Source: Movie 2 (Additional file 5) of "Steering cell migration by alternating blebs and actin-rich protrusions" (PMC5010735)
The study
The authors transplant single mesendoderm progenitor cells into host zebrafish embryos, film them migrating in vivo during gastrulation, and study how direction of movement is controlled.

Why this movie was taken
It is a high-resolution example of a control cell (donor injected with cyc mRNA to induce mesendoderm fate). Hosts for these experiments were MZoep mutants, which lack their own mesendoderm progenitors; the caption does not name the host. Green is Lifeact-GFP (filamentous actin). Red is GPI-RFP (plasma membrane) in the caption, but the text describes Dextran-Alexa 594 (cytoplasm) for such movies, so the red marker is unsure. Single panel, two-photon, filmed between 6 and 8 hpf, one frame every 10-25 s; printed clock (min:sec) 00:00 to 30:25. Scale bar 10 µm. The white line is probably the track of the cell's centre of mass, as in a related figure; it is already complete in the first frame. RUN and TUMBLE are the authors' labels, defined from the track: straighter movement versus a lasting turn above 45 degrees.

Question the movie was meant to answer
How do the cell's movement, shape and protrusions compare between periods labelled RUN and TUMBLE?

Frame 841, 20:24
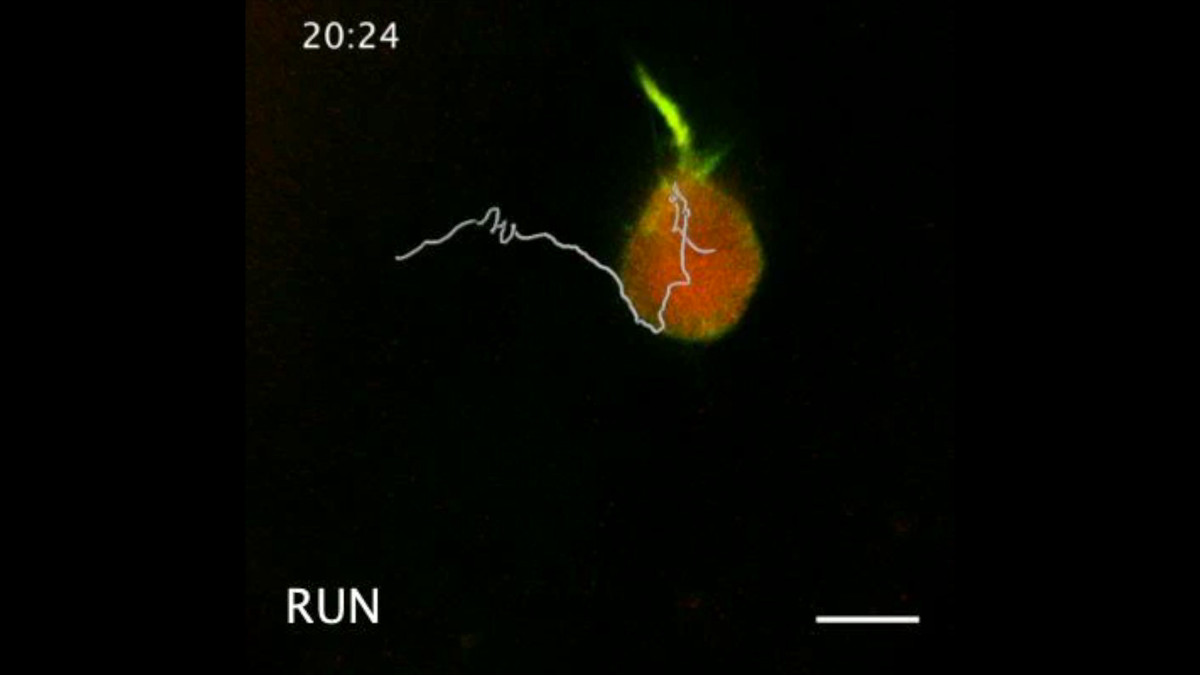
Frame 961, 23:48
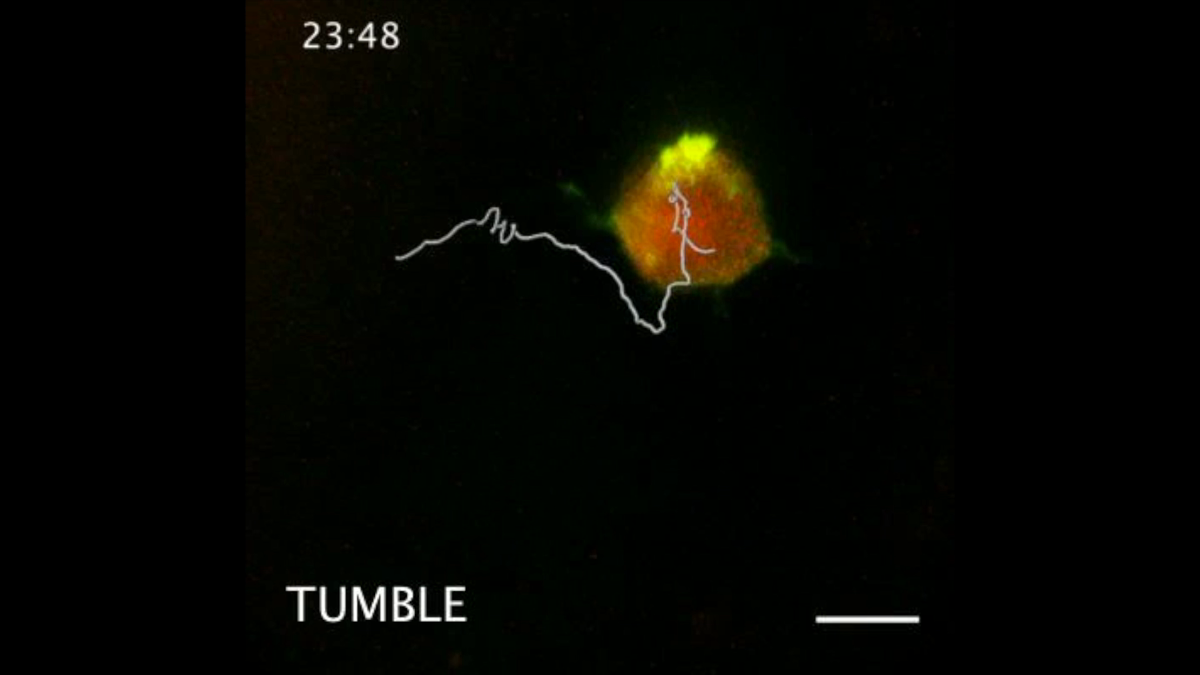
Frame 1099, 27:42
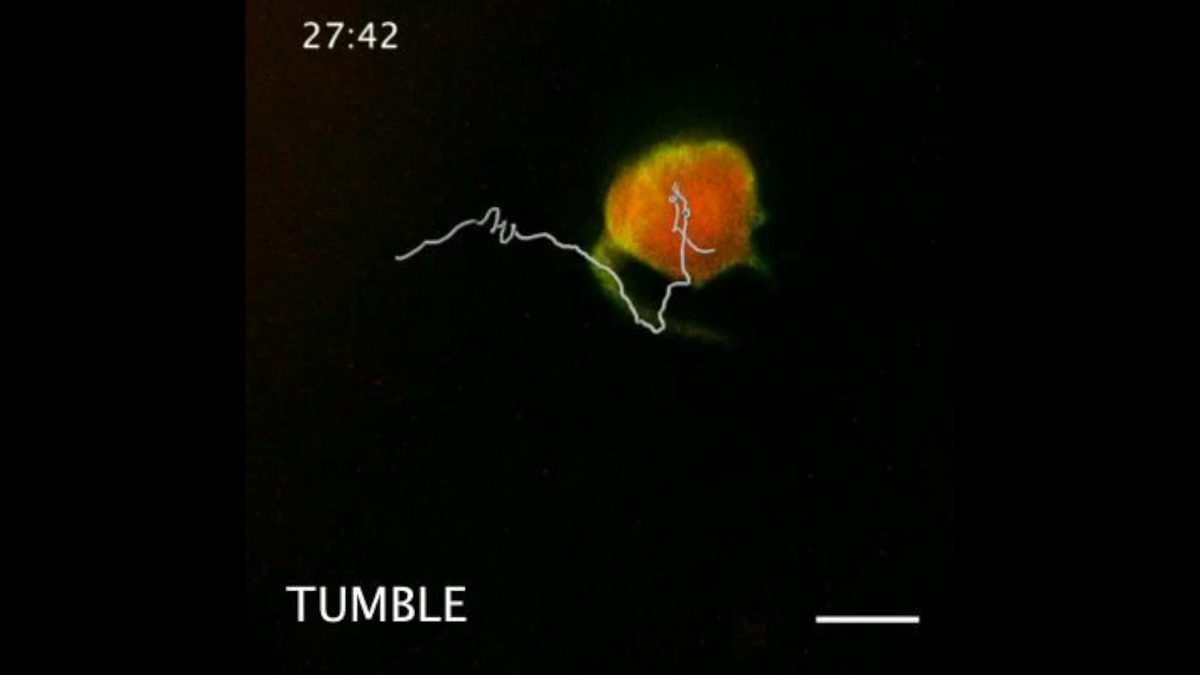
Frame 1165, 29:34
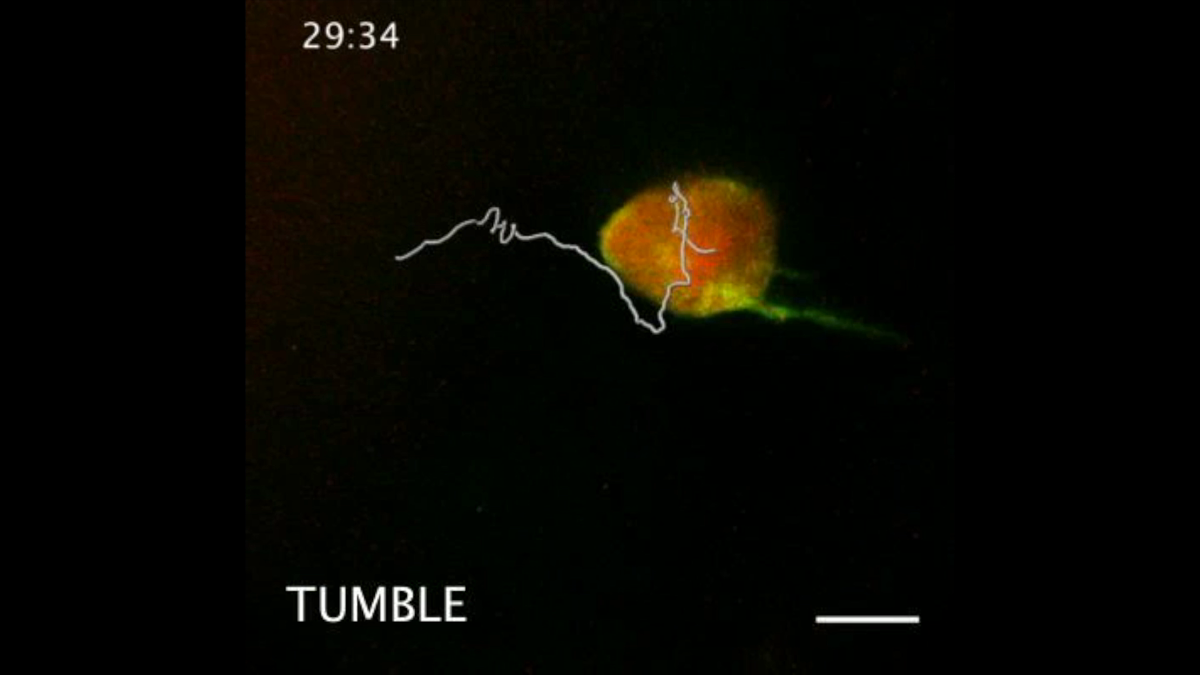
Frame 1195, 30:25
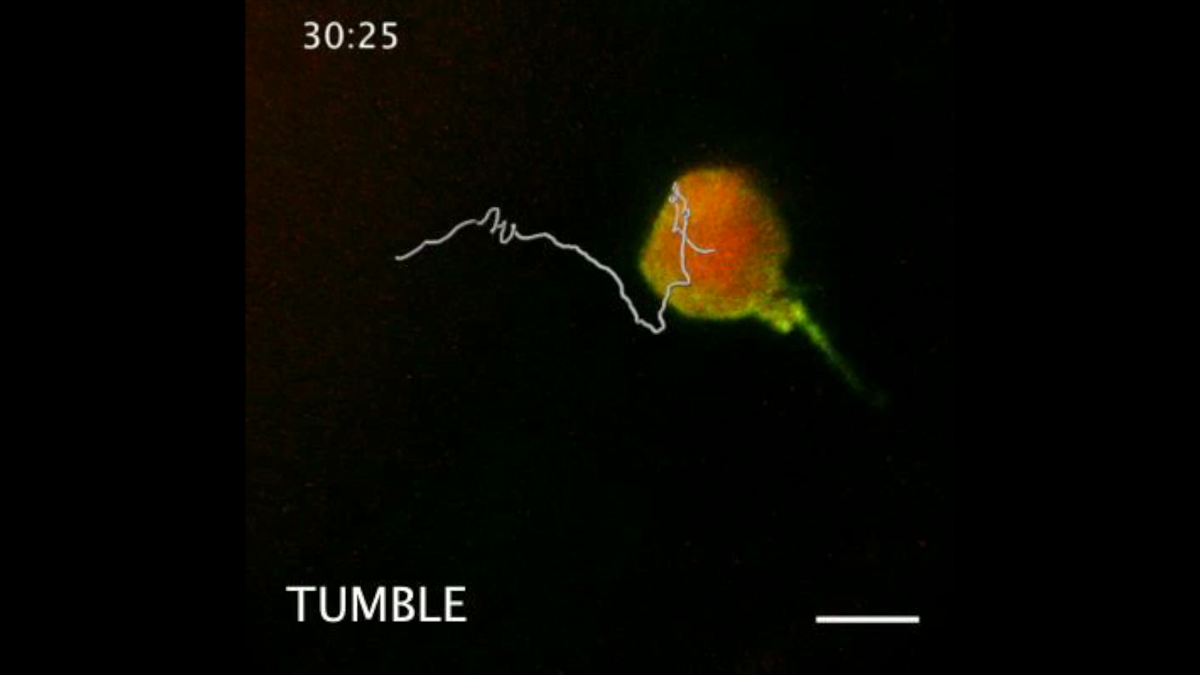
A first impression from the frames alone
A dominant protrusion appears to travel around the cell perimeter in one sense. Seen: a thick actin spike at the old front leans over (25:09), projects sideways (26:00) and is followed by an actin-rich flank corner (26:51). A long process then extends from that corner beneath the cell (27:42) and emerges on the side of the final process (28:33-29:34). Filopodia on the opposite flank shift little, which argues against whole-cell rotation. Inference: polarity may relocate by physically carrying an existing bundle or its cortical root around the cell, in contrast to losing one front and building another. Alternatives are two separate protrusions, dragging by host tissue, or cortical flow.

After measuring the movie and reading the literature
A cell's main arm swings around its edge
In one direction change of one migrating zebrafish embryo cell, the main actin-filled arm leaned over and lay along the cell's flank, and a thinner arm then grew from the same spot and swung under the cell to the new front, so that the protrusion's direction swept about 220 degrees one way in about three minutes without the body turning with it.

What is missing comes first. Whether this is one arm, what moves it, and whether it steers the cell cannot be tested here: there is no photoconversion, depth or labelled host. The one testable part of the mechanism, that the front's actin is carried to the new front, came out against.

Near the end of this control movie the cell stalls in a period labelled TUMBLE and then sets off in a new direction. At 24:59 its main actin-rich arm points up, at the old front. Over the next minute it leans left about a root that stays at the top (97 to 165 degrees). From 26:10 it lies along the left flank as a bright wedge. From about 26:41 a thinner process grows out where the wedge ended, reaches 13 um beyond the body, curls, swings beneath the cell between 27:21 and 27:52, and comes to point to the lower right, where it persists. All steps go one way, about 220 degrees in about 3.4 minutes, with signal on the path in every 10-second image. The observation is confirmed by eye and segment lists; a strict tracker joins only 114 degrees of it.

The cell does not simply roll with it. Fine processes on the lower right hold their angle, and interior texture turns little at first and later the opposite way, though that measure is weak in places.

The interpretation is partly supported. The spike is swung to the flank, but its actin does not reach the new front: the bright excess falls about ten-fold, and a cortical patch flares again at the old site. I read a relay: pivot, lie down, re-extend, pivot. Whether the halves are one arm or two is about even; an earlier filopodium stood near the second base.

The count is one event: 1 of 3 labelled tumbles in this movie, 1 of 6 cells. No comparable sweep was seen in four other movies; CAEzrin cells show partial drift, and Movie 3 builds a new front while the old process trails. The cell later moves 2.8 um, 15-35 degrees off the final process, which does not show steering.

Fig 2d uses stills from inside this window, 26:54 and 28:46, but marks only blebs; the passages read do not describe a travelling arm. Sweeping filopodia are known from cultured cells (PMC8960877). What is left as new is the size and course of this sweep within one in-vivo tumble. Counting sweeps over the authors' 11 run-and-tumble timelapses in 3D would decide whether it is a route to reorientation or a curiosity.

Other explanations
(a) Two protrusions: the spike collapses on the flank and a new process starts near the same corner and swings. For: the second process is much fainter, the actin excess has already decayed, an earlier filopodium stood nearby at about 175-198 deg, and strict tracking does not bridge the two. Against: it emerges at the wedge tip with no empty frame. 0.5.
(b) Whole-cell rotation carrying the arm. Against: opposite fine processes hold their angle; interior texture turns little, then the other way. 0.04. The texture measure is weak in places; rotation out of the image plane is not excluded.
(c) Host tissue or fluid drags the arm. For: host unlabelled, flexible bent shapes, other processes here also fold. Against: fine processes on the other side do not swing. As source of the swing 0.3; untested.
(d) Intrinsic shaft twist or buckling, as known for filopodia. As source of the swing 0.4; untested.
(e) Cortical flow moving the root. Against: the root stays put in phase 1 and the cortical patch later appears at the old front. 0.1.
(f) Display, focus or splice artefact: real frames regular, cytoplasmic signal stable. 0.02.

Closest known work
Nearest opened: PMC8960877 (passages). Filopodia in cultured cells and collagen sweep, rotate, buckle and coil through twist of the actin shaft; of 68 tips 51% counterclockwise and 9% clockwise seen from the tip; 0.004-0.008 Hz for two cells. Same: sweeping, bending Lifeact-labelled processes over minutes. Left as new: one thick arm in vivo whose direction passes round the cell body to the side of the next front during a tumble; the passages read do not link filopodial sweep to reorientation.
PMC5010735 (source, passages opened): tumbling by blebs or by a new actin-rich front; no travelling protrusion.
PMC5614560 (passages opened): neutrophil pseudopods form de novo and favour turning; authors speculate that sheets sweep out volume. No single arm moving to a new front.
PMC4397908 (germ-cell filopodia and polarity), PMC7588466 (germ-cell actin flow and bleb focus), PMC10553818 (exploratory pseudopods), PMC2910478 (lateral filopodia), PMC2994655 (mesendoderm protrusions): seen only as search openings, not opened. Circus-movement literature on travelling blebs was searched without a direct match; blebs, not actin arms (recalled, not tested).

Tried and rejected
First segmentation run returned nothing and was simplified. Farthest-tip tracking jumps to opposite filopodia at f1051-1069, so segment lists were used there. The permissive excursion detector also reports +201 deg (f403-523) and -171 deg (f265-385) in the main movie, where the kymograph shows only glow and separate protrusions, so its +222 deg is not independent proof of the sweep. The strict tracker found only +114 deg of it. Whole-cell rotation was tested by texture correlation with imposed rotations and not supported. Delivery of the bright actin mass to the new front was tested and failed. The first Movie 3 kymograph had a mask failure after frame 253 and was redone. Searches for travelling or swinging protrusions gave no direct match.

